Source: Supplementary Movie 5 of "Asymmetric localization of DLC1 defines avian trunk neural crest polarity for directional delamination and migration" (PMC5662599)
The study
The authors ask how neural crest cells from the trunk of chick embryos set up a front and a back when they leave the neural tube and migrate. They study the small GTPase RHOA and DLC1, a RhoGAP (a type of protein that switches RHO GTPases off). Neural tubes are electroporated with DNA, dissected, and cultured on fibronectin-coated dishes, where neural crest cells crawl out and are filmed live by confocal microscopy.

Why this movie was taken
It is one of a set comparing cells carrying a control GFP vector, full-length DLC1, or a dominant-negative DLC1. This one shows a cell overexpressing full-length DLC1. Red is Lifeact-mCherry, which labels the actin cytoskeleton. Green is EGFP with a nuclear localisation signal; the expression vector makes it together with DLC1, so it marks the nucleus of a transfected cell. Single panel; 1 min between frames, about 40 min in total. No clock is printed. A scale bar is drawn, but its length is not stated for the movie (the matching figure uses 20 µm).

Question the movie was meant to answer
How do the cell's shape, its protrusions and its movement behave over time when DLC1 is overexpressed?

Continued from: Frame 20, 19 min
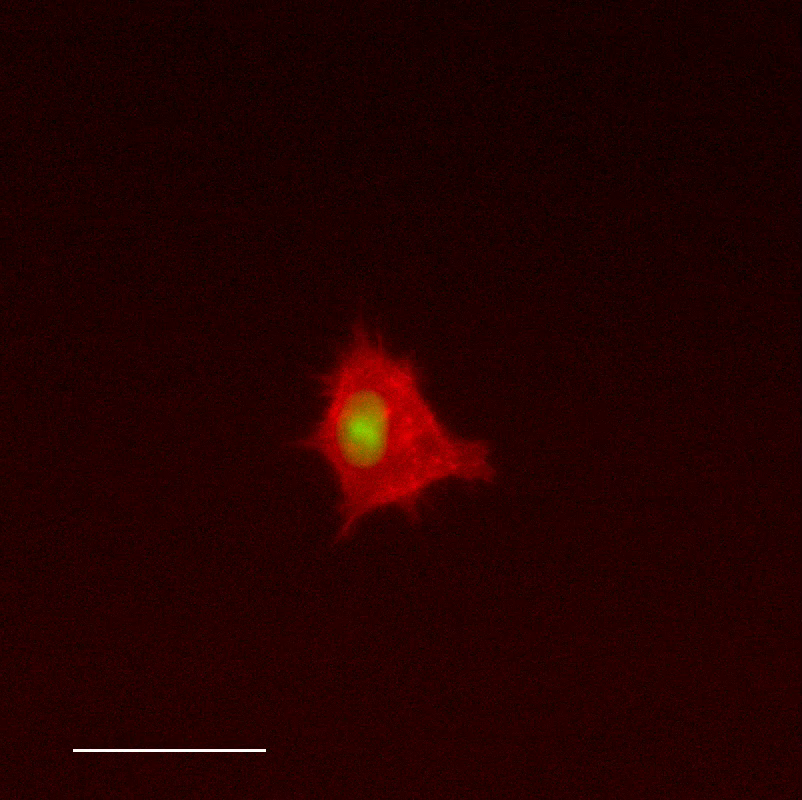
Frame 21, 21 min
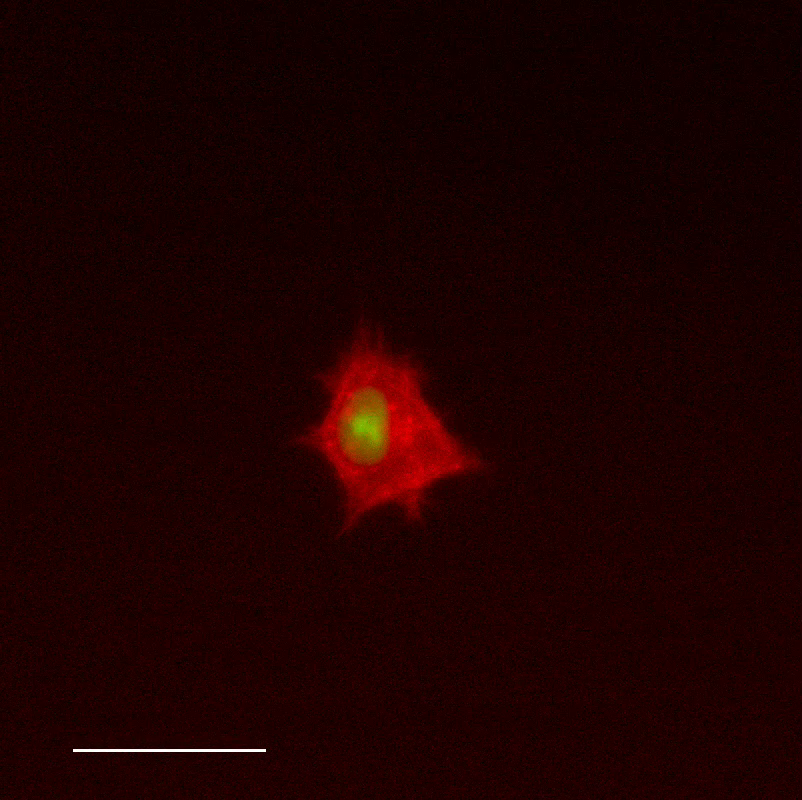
The cell loses the far-side lobe that had outlasted its rivals, so this candidate front also fails. By 21 min its blunt, splayed end has collapsed into a tapered point with only a faint tip beyond, while the narrow neck behind it has filled out into a broad wedge. Contraction probably drew the lobe's actin and membrane back into the body, although some forward spreading at the base could contribute. The actin spots there are less distinct, so I cannot say what they were.

Protrusion restarts at several other sites. The second corner of the opposite end rebuilds a short, forked projection, the flank base beside the nucleus thickens again, and spikes on the nuclear-side shoulder merge into a webbed point. The concave edge between the two corners stays curved, consistent with lasting tension. The nucleus hardly moves: the cell can still both protrude and contract, but does not hold either to one side.

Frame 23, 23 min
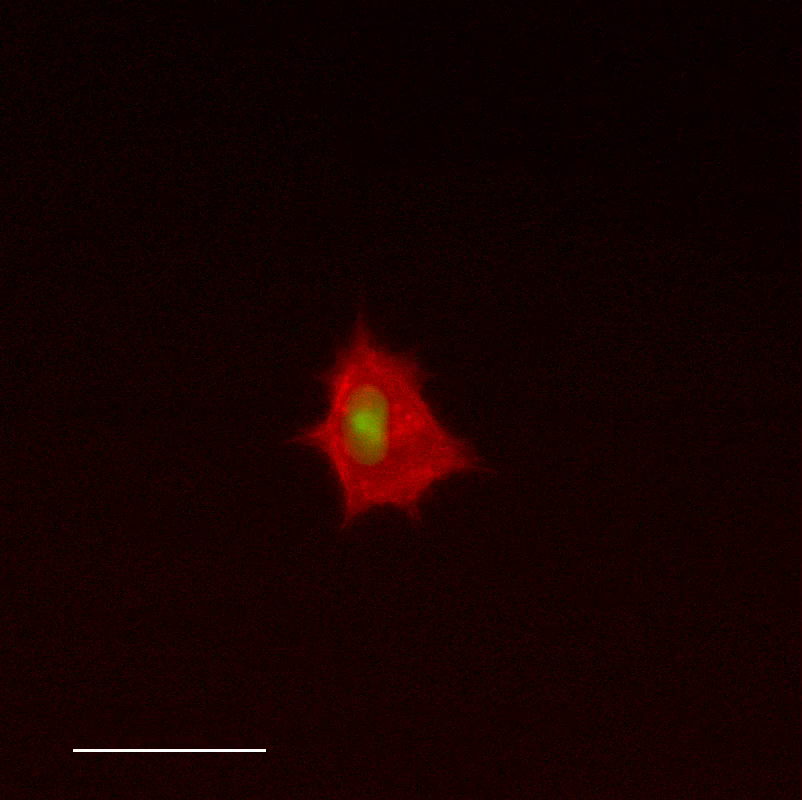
The cell extends slender points on three sides and still commits to none of them. At the ruffled end, the spikes fill in by 22 min to form a blunt, curled tuft, which then collapses within a minute into one tapered spike with a fine tip. The short-lived webbing probably folded back or was drawn in, leaving a more stable actin bundle as the spike's core.

Beside the nucleus, the flank fibre lengthens again, and at the far corner a thin process reaches past the tip left when that lobe failed. Both look like filopodial regrowth, perhaps along old adhesion sites. At the opposite end, the forked projection thins and then becomes a short, broad-based point, while the neighbouring corner shortens and the arc between them becomes shallower.

Lifeact bands along the nuclear-side flank are clearer, consistent with cortical tension, though focus may contribute. The nucleus narrows slightly but barely travels, so these protrusions still do not move the cell body.

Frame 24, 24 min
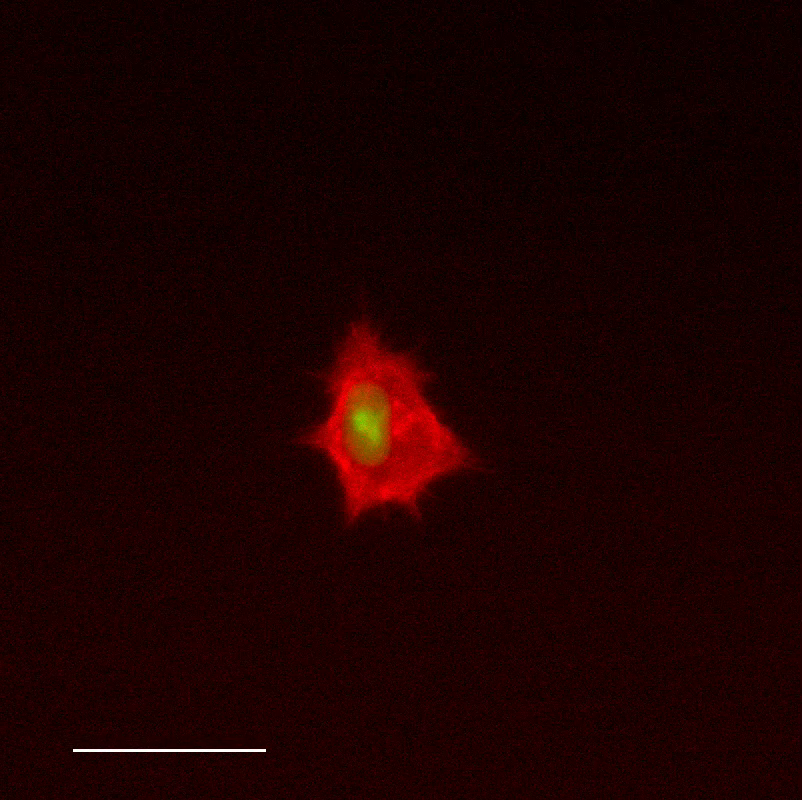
The cell switches the ruffled end back from spike to sheet: the single tapered spike widens within a minute into a blunt, notched lobe, while a faint fibre still reaches about as far as before. Branched polymerisation is probably filling in around a persisting bundle. This supports my idea of a more durable core, and shows that the webbing lost a minute ago can quickly re-form.

The other points do not advance with it. The flank fibre beside the nucleus shortens and fades above an actin-rich base, and the far corner's extended process stays thin and frays. At the opposite end, the corner nearest the flank shortens slightly, and Lifeact concentrates on the arc between the corners, consistent with local contraction there. Lifeact is also brighter along the flanks and in the patch beside the nucleus, but focus may contribute.

The nucleus stays put, so the new lobe is not yet moving the cell, and earlier lobes here failed within minutes.

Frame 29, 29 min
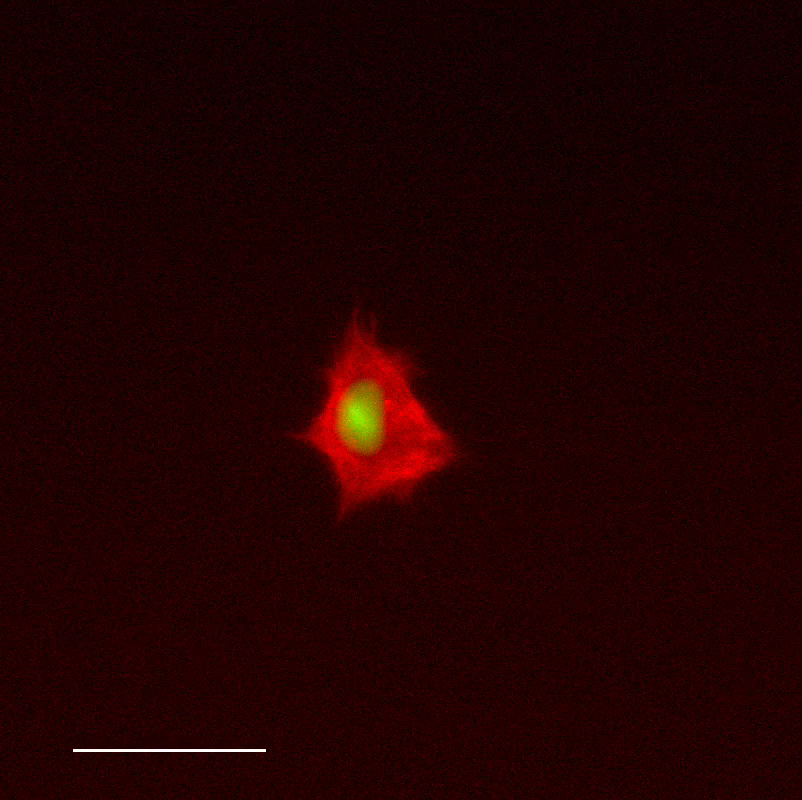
The cell again swaps sheet for spikes at the ruffled end: the notched lobe narrows, partly refills by 26 min, and gives way by 27 to a slender process. Looping and paired fibres then remain there, so the renewed webbing did not mature into a front, although this end keeps restarting protrusion.

On the far side and at the opposite end, contraction gains ground. Lifeact gathers from 27 min into a broad band running from the far corner toward the opposite end. The far corner briefly shows a splayed tip, then becomes shorter and blunter, and the second corner shrinks to a fringe. Its neighbouring corner first stretches into a thinner point, then shortens. The arc between the two flattens because they draw in, not because its middle spreads outward. The cell now covers nearly a tenth less substrate than at 24 min, most of it lost between 26 and 27 min as the band appeared, which fits actomyosin tension, though myosin is not seen. The flank fibre sharpens again.

The nucleus shifts a fraction of its width away from the shortening far side, mostly in the last minute. That could be the start of body displacement, but small stage drift is possible, and no stable front leads it.

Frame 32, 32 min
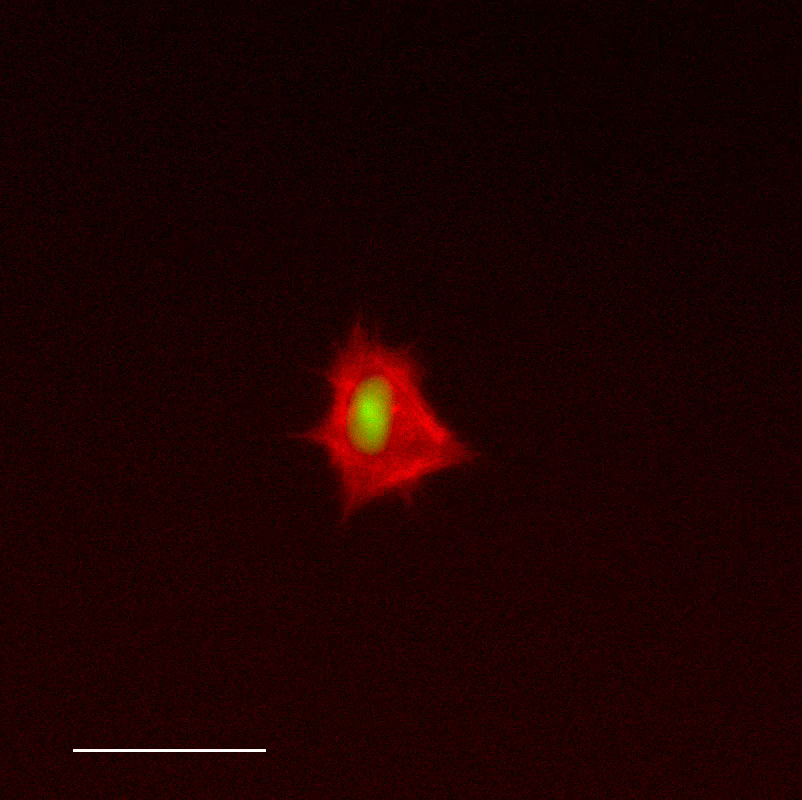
The cell turns its blunt far corner back into a tapered projection, flanked by actin bundles that converge toward it. A thin process shoots out there by 30 min, shortens and frays at 31, then regrows as a broader-based point. Lifeact meanwhile condenses into sharper bands along the far flank and the neighbouring edge, which curves inward again. Tension between adhered corners, with polymerisation at the tip, would explain this; sharper focus may add contrast.

At the ruffled end, the looping fibres shorten. Webbing fills in on the far shoulder by 31 min, then breaks into spikes at 32, while the nuclear-side shoulder also bristles. The flank fibre shortens, then regains most of its reach.

The nucleus narrows and drifts back toward the far side, reversing the shift I considered a possible start of displacement. Much of the cell's outline, including the flank edge, moves the same way by most of that distance. The to-and-fro is therefore better explained by the whole cell or the stage shifting than by the nucleus sliding inside a fixed cell, and no net migration has started.

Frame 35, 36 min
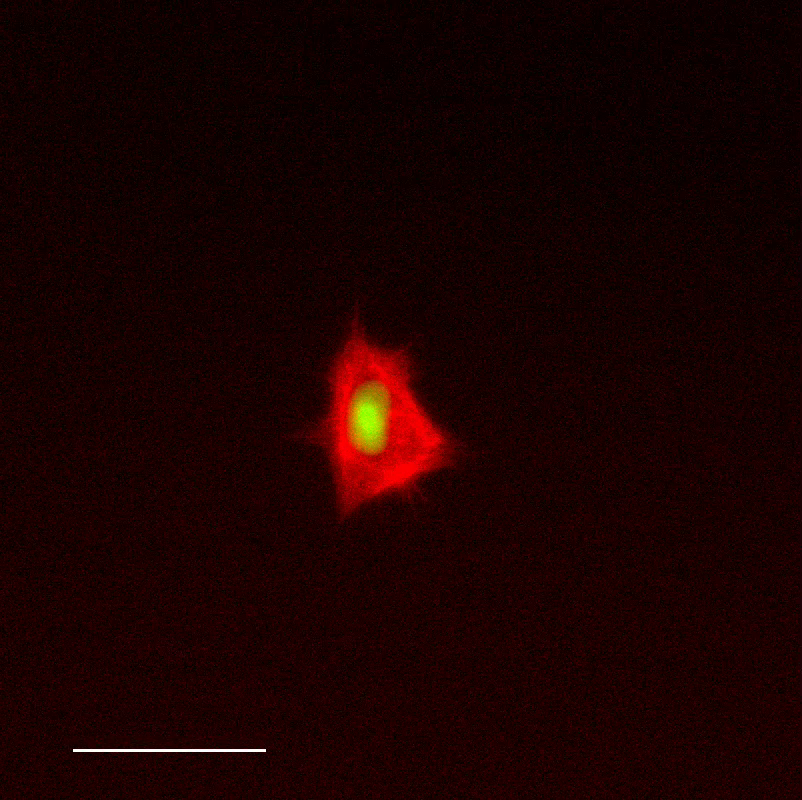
The cell contracts into a compact triangle, pulling in its far side and its flank together instead of letting one become a front. The far corner blunts by 34 min, frays, and by 36 min has drawn back, with only faint fibres beyond it. Beside the nucleus, the flank fibre first splays on a broader base, which then collapses into a nearly straight edge backed by a Lifeact band. The faint fibre still reaches its old tip position, probably held by adhesion while cortical tension flattens the membrane behind it.

Two protrusions flare and turn over: the corner nearest the flank gains an actin-dense tip at 35 min and loses it a minute later, while the ruffled end's spike extends, shortens and extends again.

Sharp edge bands argue again that excess DLC1 has not abolished contractility. The nuclear signal brightens with Lifeact, so intensity alone does not show more actin. The nucleus stays put: contraction on both sides reshapes the cell without moving it.

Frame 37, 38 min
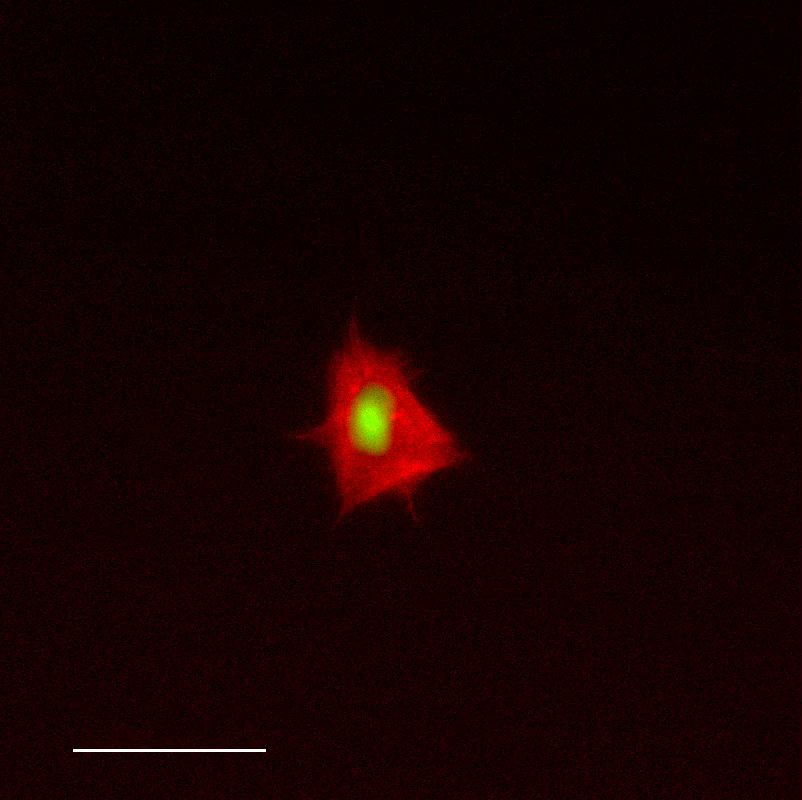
The cell sends thin protrusions out again from the sites it had just pulled in, but its body stays as compact as before, so the contraction is not undone. Beside the nucleus, the nearly flat flank first frays into several fibres, then gathers into a tapered projection by 38 min, with its tip close to the old position. Polymerisation is probably refilling a track held by adhered fibres, now over many cycles. The far corner also pushes out to a sharper point, mainly past the limit of its last retraction.

At the opposite end, short spikes at the second corner resolve into one longer filopodium, and the corner nearest the flank sends out a thin fibre at 37 min that has shortened a minute later. The ruffled end's spike shortens at 37 min and regrows, while spikes sprout on its far shoulder. Lifeact bands along some edges soften, though the whole Lifeact signal dims and the covered area does not recover, so this is weak evidence for easing tension. The nucleus barely moves: nearly 40 minutes of protrusion on all sides have produced no lasting front or clear migration, consistent with disturbed polarity, pending the control.

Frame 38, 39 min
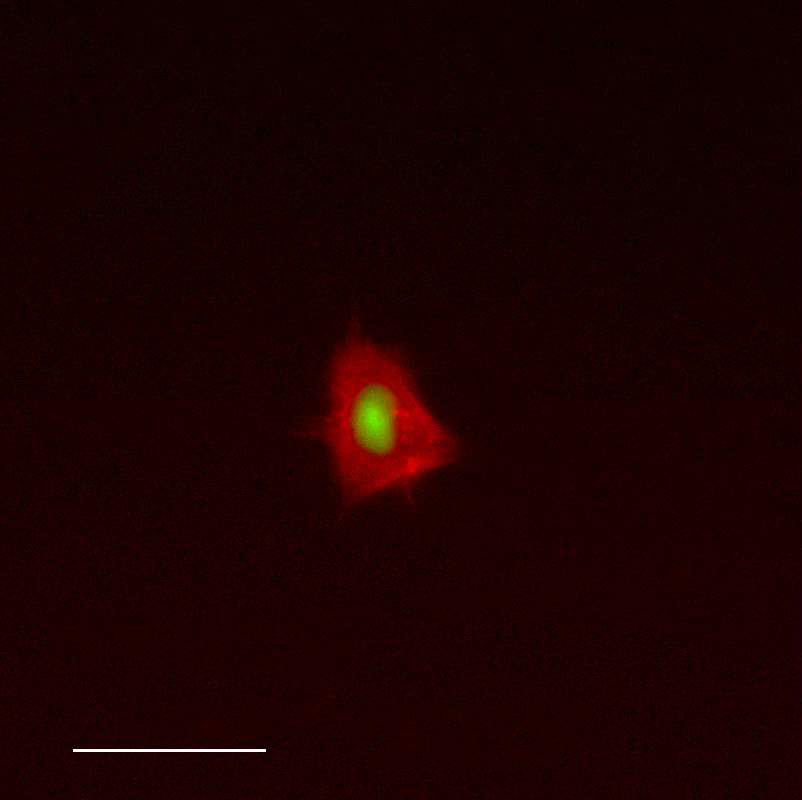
The cell starts to withdraw again from the sites it had just rebuilt, so the protrusive recovery at 38 min was as brief as the earlier ones. Beside the nucleus, the tapered projection comes apart into faint separate fibres above a nearly straight edge, and the longest still reaches about its old tip position. This again fits adhered fibres outlasting the sheet around them. The far corner loses its sharp tip and blunts, and the spikes on the ruffled end's far shoulder are no longer distinct.

At the second corner, the new filopodium shortens slightly while Lifeact gathers into a compact spot at its base, perhaps from local contraction or a small ruffle. The whole Lifeact signal dims and softens, so some thin tips may have faded without retracting.

The nucleus stays almost in place. Over the whole movie, the cell protrudes and contracts vigorously but never keeps a front or clearly migrates, consistent with excess DLC1 disturbing polarity. Only the control and dominant-negative movies can tie this to DLC1.

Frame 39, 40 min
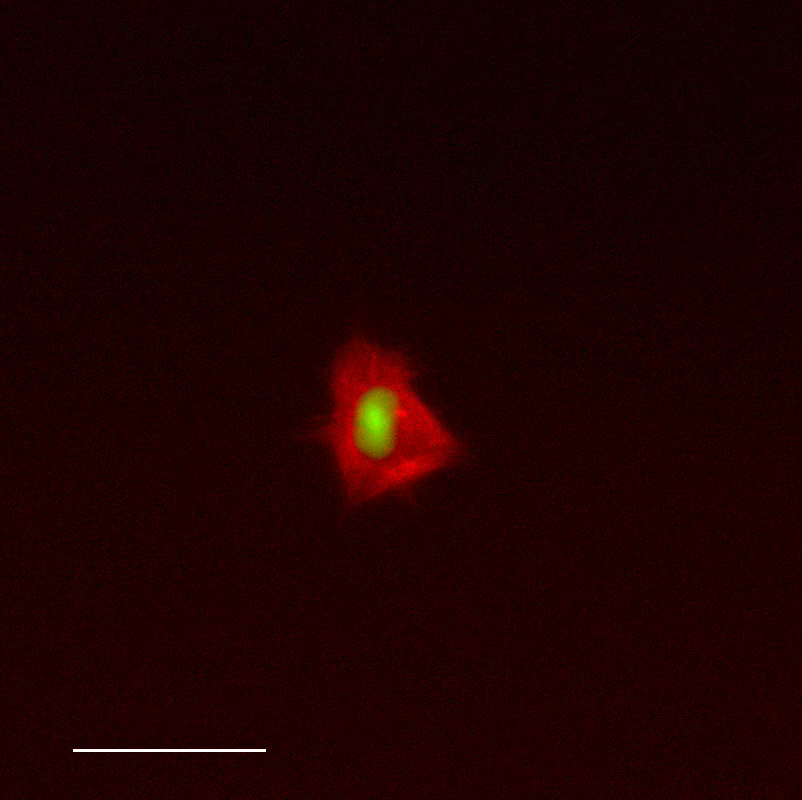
The cell ends the movie still swapping one short-lived protrusion for another with no side in command, but it is clearly smaller in outline than when it began. The far shoulder of the ruffled end, which had lost its spikes a minute ago, spreads again into a small spiky lobe, with faint fibres running through it toward the edge. Polymerisation has probably restarted there, while the neighbouring central spike shrinks to a faint tip. Beside the nucleus, the separate fibres regain a small tapered base, and the far corner sharpens slightly.

At the opposite end, the filopodium on the second corner fades, and the compact Lifeact spot at its base gives way to a broader band along the edge. This favours local contraction over a ruffle as the spot's cause, though blur could also spread it.

The nucleus shifts only slightly. The cell now covers about a quarter less substrate than at the start, so across these forty minutes retraction has slowly outweighed protrusion. Turnover without clear migration fits weakened front–rear restraint, with contractility apparently retained; one cell cannot show that DLC1 is responsible.

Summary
A migrating neural crest cell needs RAC-driven protrusion at one side and RHOA-driven contraction holding the others quiet. This DLC1-overexpressing cell protrudes and draws in, but confines neither to one side. At 0 min it has spikes and small lobes around most of its perimeter. By 6 min a fibre extends from the flank beside the nucleus while the ruffled end makes webbing. Lobes at the far side and opposite end at 17 min hint at a front; one is gone at 18 min, and the other reaches furthest then and has collapsed by 21. Edges also draw in between anchored points, and at 36 min contraction on two sides leaves a compact triangle. Thin protrusions restart by 38 min, but the body does not re-spread. Most protrusions last only minutes, though some sites are reused. The nucleus ends displaced by about 0.4 of its width, with no sustained migration. Beneath this turnover runs a slow trend: spread area grows slightly until about 13 min, then falls to about three quarters of its starting value by 40 min. Most of the fall precedes the Lifeact dimming at 39 min, so fading does not explain it.

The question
The movie answers the descriptive question clearly for this cell, but only partly shows what excess DLC1 does. The cell stays multipolar, sending out short-lived spikes and lobes on several sides (0, 6 and 17 min). Candidate fronts fail at 5, 9 and 21 min. The small nuclear shift at 29 min reverses by 32, with much of the outline moving along. The companion control cell gives the contrast: its nucleus travels more than two nuclear widths in about the same time, and it keeps one lobe and a tail for over 20 min, although it too has more than one process. The dominant-negative cell travels little and rounds up at the end. So the control makes a DLC1 effect likely, but with one cell each it is not proof. Loss of ROCK activity, downstream of RHOA, makes other cells multipolar with competing lamellipodia (PMC7380942), which fits. The authors describe RHOA activity in another DLC1 cell as low and unpolarised; this movie has no RHOA readout. Contraction seems to persist here, so RHOA function is probably not lost entirely.

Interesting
First, the flank beside the nucleus repeatedly protrudes along nearly the same track (1, 6, 15, 29 and 38 min). Its reach peaks at 15 min; from 17 min on its fibres mostly end within a narrow zone nearer the body. Lasting adhesions or retraction fibres may guide regrowth. I am moderately confident of the reuse, less so of the cause; film paxillin or vinculin with a membrane marker.

Second, Lifeact bands persist or re-form along inward-curving or straight edges, and one is strong at the opposite end at 40 min. This is unexpected, since DLC1 removes stress fibres and cortical myosin phosphorylation in hepatoma cells (PMC2464714). Remaining RHOA, or another activator of myosin, could sustain tension. Confidence is moderate; image myosin light chain and a RHOA biosensor, then inhibit ROCK or cut a band with a laser.

Third, the cell loses spread area, with a sharp step between 26 and 27 min as a Lifeact band appears. DLC1 also shrinks hepatoma cells, through loss of ROCK signalling (PMC2464714). Weakening adhesion, contraction or light damage could each explain it here. I am confident of the shrinkage and not of its cause; measure membrane area with lower-exposure controls. The nucleus does not simply narrow: it rounds up by 9–11 min and is long and narrow again by 32 min, ending only slightly narrower than at 0 min. Rotation or squeezing could explain this; measure nuclear volume in 3D.

